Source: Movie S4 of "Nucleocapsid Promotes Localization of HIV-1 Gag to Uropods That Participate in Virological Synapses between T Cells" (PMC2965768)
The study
T cells can be round or polarized, with a leading edge at the front and a protrusion called a uropod at the rear. The authors express fluorescently tagged Gag, the main structural protein of HIV-1, in T cells and use fluorescence microscopy to study where it is found and what determines this.

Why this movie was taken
It is a control for a similar movie in which a surface protein was also labelled with antibodies, which can crosslink proteins. Here no antibody was used. The cell is from P2, a human T cell line cloned from A3.01, infected with VSV-G-pseudotyped HIV-1 encoding Gag-YFP (green, the only channel). Cells were kept at 4°C for 30 min to make them lose their polarized shape, then moved to a 37°C microscope stage. Filming began about 5 min later, with one image every 30 s for 26 min. Single panel; no scale bar or clock is shown.

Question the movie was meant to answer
Without antibody labelling, how is Gag-YFP distributed in the cell, and does its distribution change, along with cell shape, after warming?

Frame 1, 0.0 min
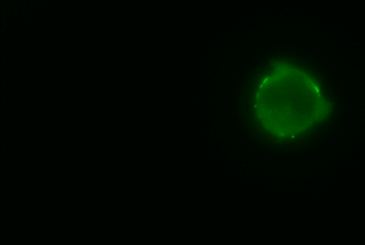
This T cell is making Gag-YFP, and about five minutes after warming it is still mostly round, with no clear front or uropod. From other work, Gag is synthesized in the cytosol, binds the inner leaflet of the plasma membrane through its myristate and a basic patch that recognizes PI(4,5)P2, and multimerizes there into assembling particles. The frame fits both pools: a diffuse haze fills the cytoplasm, dimmer over what is probably the large nucleus, while brighter patches and dots sit on the cell edge. The two main patches lie about a third of the way round the cell from each other, with isolated puncta elsewhere, so membrane Gag is already clustered but not gathered at one pole. The dots could be single assembly sites or groups of them; this resolution cannot tell.

Two blunt bulges hold only diffuse Gag, and are probably early protrusions, as actin and myosin activity recovers from the cold. Neither can yet be called a leading edge or a uropod.

Normally a polarized T cell pushes out actin at the front and contracts with myosin at the rear, and cortical flow can carry membrane-linked material backward. The test is whether Gag clusters collect at one pole as shape returns, without antibody crosslinking to drive them together.

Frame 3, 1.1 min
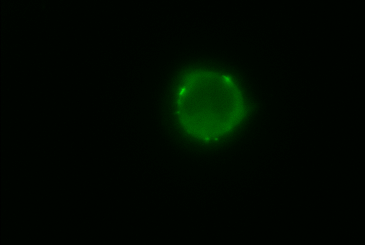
The cell is still unpolarized, and the bulges that might have become a front have not lasted. Within half a minute both pull back, leaving a low hump on one side, and only a faint tip then reappears on the other. That fits short-lived protrusions or blebs from a recovering actomyosin cortex, with no dominant front yet.

The whole cell shifts by more than its own diameter while staying round. Without a leading edge to drive it, this is probably passive drift or stage movement rather than crawling.

Membrane-bound Gag stays in discrete clusters that keep their order around the edge, including the two neighbouring puncta. All shift in the same sense, suggesting a small rotation of the cell, but one large patch travels about 30° along the edge and the other only about 15°, narrowing the gap between them. Membrane or cortical flow could be carrying the faster one, although out-of-plane tilt could contribute. Neither patch clearly compacts. Gag has not yet gathered at one pole.

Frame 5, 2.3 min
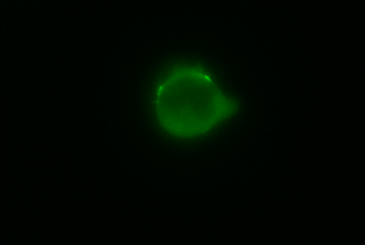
The cell is breaking its round symmetry. The faint tip seen earlier has lasted and grown, first into a broad wedge and then into a blunt cone, with diffuse cytosolic Gag filling it. Sustained growth over about a minute suggests actin-driven extension or local cortical contraction pushing cytoplasm out, rather than a brief bleb. The cell body shifts away from the cone, so this could be an early trailing uropod. It could equally be a leading protrusion on a drifting cell, so its identity is still open. A faint, ragged extension also appears beside one large Gag patch, so other edges remain active.

Membrane Gag has not moved into the cone: both large patches stay outside it, and the distance between them no longer changes. The paired puncta disappear together in the last half minute, more likely by leaving focus as the cell tilts or deforms than by simultaneous particle release. The patch beside the ragged extension spreads along the edge at the same moment, probably for the same reason.

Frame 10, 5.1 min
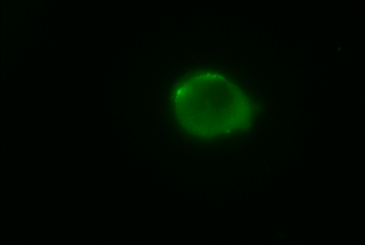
The T cell is starting to polarize, and the protruding side now looks more like a leading edge than a uropod. The earlier cone did not last: it shrank within a minute, leaving the cell almost round, then a broader protrusion grew from the same flank and widened into a blunt, cytoplasm-filled lobe. The cell lengthened and its body shifted toward this lobe, as expected if actin-driven protrusion is taking over, though drift could still contribute to the movement. This weakens my suggestion of a trailing uropod.

Membrane Gag remains out of the lobe. The two main patches lie on the flank and toward the opposite end, and the flank one resolves into a row of puncta, so it is a group of clusters. This row moves about 30° around the edge, away from the lobe, while the other patch swings briefly the other way at 3.4 min and ends where it began. The gap between them therefore narrows from about 100° to about 70°. Rotation in the image plane would keep that gap, so cortical flow or tilt is needed; the brief swing favours tilt, and rearward flow is unproven. The patches remain separate, without a defined uropod.

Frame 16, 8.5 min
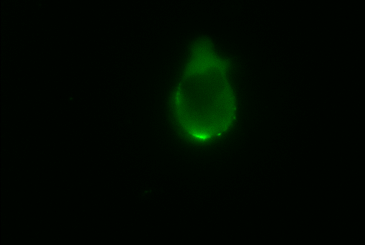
The T cell now has a clear long axis, with a leading edge at one end and its strongest Gag patch at the other. The lobe subsided into a low, broad shoulder while its position shifted around the edge, then surged outward after about 6.8 min, becoming a cone and then a blunt, side-branched front. The opposite end hardly moves, so the cell lengthens by extending its front, probably through actin growth and pressure from cortical contraction.

The lobe and both main Gag patches swing round by roughly a quarter turn in the same direction, the gap between the patches is back to about 100°, and the bright patch was already nearly opposite the lobe at 5.1 min. Rotation, or repositioning of the front, therefore explains much of the apparent movement to the rear. The puncta on the other flank do not follow, however. They stay almost in place from 7.3 min while the bright patch comes round toward them, and their distance from it along the edge shrinks by about a third between 6.8 and 8.5 min. Rigid rotation would keep that distance, so this hints at cortical flow gathering Gag at the rear, although tilt could contribute.

Other clusters still line both flanks and the rear is rounded, so Gag is excluded from the front but not yet gathered in a distinct uropod.

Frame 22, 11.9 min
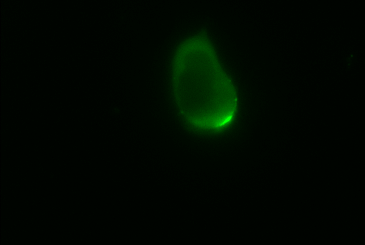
The T cell keeps its front-rear axis and now pushes its nucleus forward, away from the Gag-rich rear. The front first shrinks to a small peak by about 10.2 min, then surges again near 11.3 min. The dim, probably nuclear region elongates into this extension through a flank narrowing, and the rear advances slightly. Myosin contraction behind the nucleus probably helps, and early crawling is plausible, but drift remains possible. The haze left between nucleus and rear edge is brighter than the cytoplasm at the front, so it may include out-of-focus membrane Gag.

Membrane Gag becomes more one-sided. The flank row fades to a faint punctum, by movement or loss of focus, and the puncta seen there later lie progressively closer to the rear. The bright rear patch slides toward the puncta on the opposite flank, which do not move forward to match, and its nearest neighbour is no longer separate. Rotation alone would preserve these spacings, so this strengthens the case for convergence by cortical flow, although merging is unproven. The rear is still rounded, without a distinct uropod.

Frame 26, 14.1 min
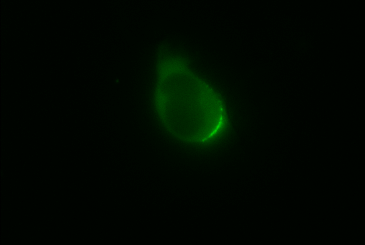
The T cell now holds most of its visible membrane Gag in one crescent opposite a renewed front, with a few puncta trailing along one flank. At 12.4 min a row of puncta sharpens along the rear, where there was only haze half a minute before, with a dim gap between it and the bright patch. The gap brightens at 13.0 min and is nearly filled by 13.6 min, leaving the far flank almost bare. Yet the whole arc keeps its length over this minute, about nine tenths of a body diameter, and the row hardly nears the patch. Focus or local brightening therefore explains the closing gap better than fast transport. The slower change is more telling: the row lies about half a body diameter from the patch centre, whereas the flank row lay about 0.9 diameters away at 8.5 min. If it is the same Gag, seen out of focus in between, it has slid rearward, as cortical flow would do.

The crescent and front swing round together, so the cell also rotates or tilts. At 14.1 min the crescent is dimmer and shorter and still resolves into puncta, so clusters have gathered without clearly fusing.

The front retracts by 12.4 min, then regrows into a broad, branched lobe by 14.1 min, while the indented nucleus rounds up, probably as squeezing eases. A faint wedge outside the crescent may be an early uropod or a retraction fibre.

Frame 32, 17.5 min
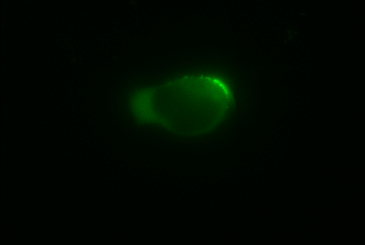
The T cell has kept its polarity while turning: the front and the Gag crescent swing round by about 70° in the same sense. Their offset hardly changes, so most of this is rotation of an established axis. The cell body stays almost in place, with no clear crawling.

The front still cycles. It broadens by 15.8 min, subsides to a low cap by 17.0 min, then by 17.5 min pushes out a blunt lobe behind a sharp neck, while the nucleus stays in the body. Actin growth probably combines with contraction at the neck to fill the lobe with cytosolic Gag.

Membrane Gag remains excluded from the front, and it goes on gathering during the turn. The crescent's far end draws in, and the stretch of edge from there to what is probably one flank punctum shortens from about one body diameter at 14.7 min to about 0.7 by 17.5 min, mostly before 16.4 min. A rigid turn would keep that length, so this supports cortical flow, although focus could hide the crescent's end. The nearer flank puncta keep their spacing; a farther one comes into view as the front retracts and dims as it re-extends, so the row itself does not clearly spread. The faint wedge recurs beside the crescent, favouring a real rear structure, but not yet a distinct uropod.

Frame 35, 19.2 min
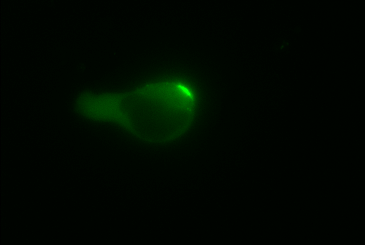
The T cell now advances toward its front as well as cycling it. By 18.1 min the neck disappears with little retraction of the lobe, as the body catches up. A faint tip then becomes a cone at 18.7 min and a long, blunt extension by 19.2 min, fastest in the last half minute. The rear edge follows throughout, which suggests actin-driven protrusion with rear contraction; crawling is likelier than before, since faint background specks do not share the last shift, although drift of a loose cell is possible. The nucleus stays in the body, while cytosolic Gag fills the extension.

Membrane Gag stays out of this front. The crescent nearly vanishes at 18.1 min and returns as a short, intense patch; recovery this fast points to focus or tilt, so its compactness does not prove clustering. The flank puncta dim without clearly closing on the patch, giving no new evidence for rearward flow. The faint rear wedge is last seen at 18.1 min, more like a retraction fibre than a uropod, though focus could hide it.

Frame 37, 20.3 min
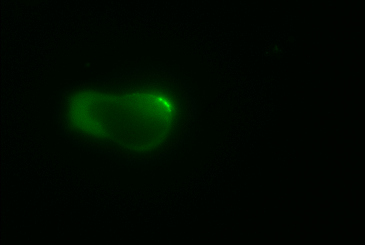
The T cell now hauls its nucleus and rear into the protrusion it has already built. The front gains little ground but widens, while the rear edge advances about twice as far, fastest in the last half minute, so the cell shortens. The dim, probably nuclear region lengthens through the neck and into the lobe, and the neck opens around it, leaving a cap of cytosolic Gag at the tip. Myosin contraction behind the nucleus, with the front gripping the substrate, is the likely cause. Drift could not shorten the cell, and the background specks do not follow the last advance, so crawling is now well supported.

Membrane Gag travels with the rear, still absent from the front. The patch dims and resolves into about three puncta, so the smooth, intense bar was clusters blurred together. A faint flank punctum ends slightly nearer to it, but shortening of the cell could explain that without cortical flow. The rear stays rounded, with no distinct uropod.

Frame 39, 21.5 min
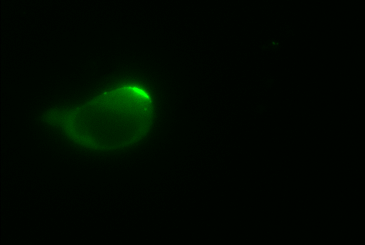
The T cell finishes drawing its body through the neck and starts a new, narrower front. By 20.9 min the rear has kept advancing and the neck is gone, leaving a tapered cell. By 21.5 min the old lobe has been absorbed into the body, the nucleus has rounded up as squeezing eases, and a thin, faint extension pushes ahead. Rear contraction followed by renewed actin protrusion would explain this order. The background specks do not share the forward movement, which again favours crawling over drift.

Membrane Gag stays at the rear shoulder and out of the new front. The patch returns as an intense, smooth bar within about half a minute, and nearby puncta sharpen too, so focus or tilt is more likely than new assembly. A flank punctum and one just behind the patch keep nearly constant distances from it, so Gag is now mainly carried with the rear; the slight approach I noted last time has not continued. There is still no distinct uropod.

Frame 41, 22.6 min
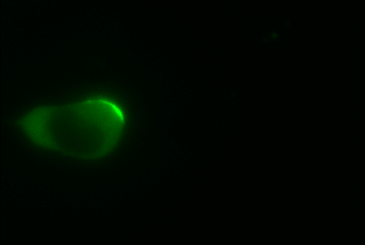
The T cell fills its new front and then pulls its rear after it, repeating the push-and-haul cycle seen since about 19 min. By 22.0 min the thin extension has widened into a cone packed with cytosolic Gag, its tip leading the rear edge. By 22.6 min the tip has nearly stalled while the rear advances faster, so the cell shortens. The nucleus, stretched toward the neck at 22.0 min, stays behind the cytoplasm-rich front and becomes more compact. Actin protrusion followed by myosin contraction at the rear would explain this. The background specks do not share the movement, so crawling remains the best reading.

Membrane Gag still spares the front and now forms a curved crescent reaching the rearmost corner. The punctum just behind the patch meets its end at 22.0 min and is no longer separate, while the flank punctum ends slightly closer. This reopens the possibility of convergence, although turning or tilting could bring both inward. The Gag-capped corner is more angular, but not yet a distinct uropod.

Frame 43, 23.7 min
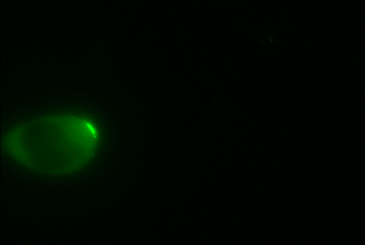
The T cell completes another haul, drawing its nucleus and rear into the cone-shaped front. The rear edge advances slowly until 23.2 min, then more than twice as far in the next half minute. The waist behind the front smooths out into an egg shape. The dim, probably nuclear region moves forward relative to the cell, thinning the cytoplasm ahead of it and widening that behind, as myosin contraction at the rear would do. The background specks shift far less than the cell, supporting crawling, but the tip now meets the image border, so front growth cannot be judged.

Membrane Gag stays at the rear corner as a short, intense bar. The flank part of the crescent dims to faint puncta by 23.2 min and is then lost, so defocus or tilt is as likely as rearward flow. A small punctum is again distinct at the bar's end, probably the one seen before, so the contact at 22.6 min was not clear fusion. Another faint punctum appears farther along the rear edge. The rear is still blunt, without a distinct uropod.

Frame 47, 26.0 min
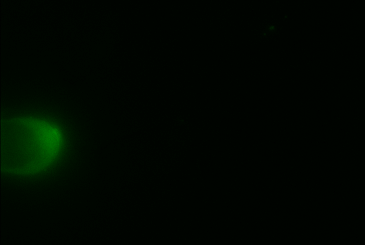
The T cell keeps hauling itself forward until its front leaves the field. A broad lobe has formed ahead of a waist by 24.3 min. The dim, probably nuclear region then follows it, leaving a thicker cap of cytoplasm behind, as rear contraction would do. The rear edge advances throughout, pausing only around 25.4 min. The brighter background specks wander without matching this advance, although one very faint speck may move about as far, so some drift remains possible.

Membrane Gag almost disappears from view: the intense rear bar becomes haze within half a minute, then a faint spot and short line return at the same corner. As at 18.1 min, defocus is likelier than rapid release or disassembly.

Over the movie, without antibody, scattered Gag clusters became concentrated at the rear as the cell polarized, and stayed there through turning and advance. Gradual closing of clusters from both flanks on the rear patch, between about 7 and 17 min, supports cortical flow, but does not prove it. A distinct uropod never became clear.

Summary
HIV-1 Gag occupies two pools in this T cell: diffuse cytosolic Gag, and membrane-associated clusters that are probably assembling particles. At 0.0 min the cell is nearly round, with clusters scattered around its edge and short-lived bulges. Protrusion then breaks symmetry: a Gag-poor lobe forms by 5.1 min, and a clear front-rear axis by 8.5 min. Between about 7 and 17 min, clusters on both flanks gradually close in on the brightest patch. Rigid rotation would keep these spacings, so rearward cortical flow is likely, though tilt and focus changes limit the evidence. A rear crescent is present by 13.6 min; by 17.5 min the whole axis has turned, with some puncta still trailing along a flank. From about 19 min the cell crawls in cycles: the front fills with cytosol, then the nucleus and rear are drawn in, as at 21.5 min. Actin growth and myosin contraction probably drive this, though neither is labelled. Gag travels with the rear, sometimes fading, probably through defocus. At 26.0 min the front lies outside the field and only a faint rear spot is visible, but a sharp, bright rear patch returns two frames later, as defocus predicts, before the cell leaves.

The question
Partly answered. Without antibody, Gag-YFP is diffuse in the cytosol and clustered at the cell edge. As the cell changes from round to polarized, the edge clusters go from scattered (0.0 min) to mostly at the rear, absent from the front (17.5 and 21.5 min). Convergence shows best as a slow trend: puncta on one flank come about a third nearer the rear patch between 6.8 and 8.5 min, and the rear Gag band shortens again between 14.7 and 17.5 min. The gap that fills at 12.4 to 13.6 min is weaker evidence, because the arc keeps its length. The antibody-labelled companion, Movie S3, ends with a similar rear crescent opposite a cytosol-filled front. So antibody crosslinking is not needed for Gag to polarize in this cell. The movie does not show a distinct uropod, and with no uropod marker it cannot confirm Gag's location there. Rotation, tilt and focus changes obscure some movement. At one image every 30 s, the labelled times run about 13% long. One cell cannot show how common this is.

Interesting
1. The Gag-rich side keeps facing away from the front even while the axis turns (8.5 to 17.5 min), and the brightest patch was already nearly opposite the lobe at 5.1 min. Gag may simply follow the rear, or its clusters may mark or stabilize it. In other work, uropod accumulation needs higher-order Gag multimerization, and a myosin light chain kinase inhibitor disperses Gag (PMC3399408), which favours following. The association is fairly sure, its cause unknown. Compare axis persistence in cells expressing multimerization-defective Gag.

2. Gathered Gag still resolves into separate puncta (14.1, 17.5 and 20.3 min), and single puncta can be followed as they near the rear patch. Clusters may be transported whole, rather than Gag monomers being redirected to the rear. Moderately sure. Photoconvert flank clusters and track them in three dimensions, with and without myosin inhibition.

3. The probably nuclear region repeatedly elongates through a neck (11.9 and 20.3 min) as the rear advances, suggesting that the nucleus limits each haul. Moderately sure of the shape change, less of the cause. Label DNA and myosin, then inhibit myosin or alter lamin levels.

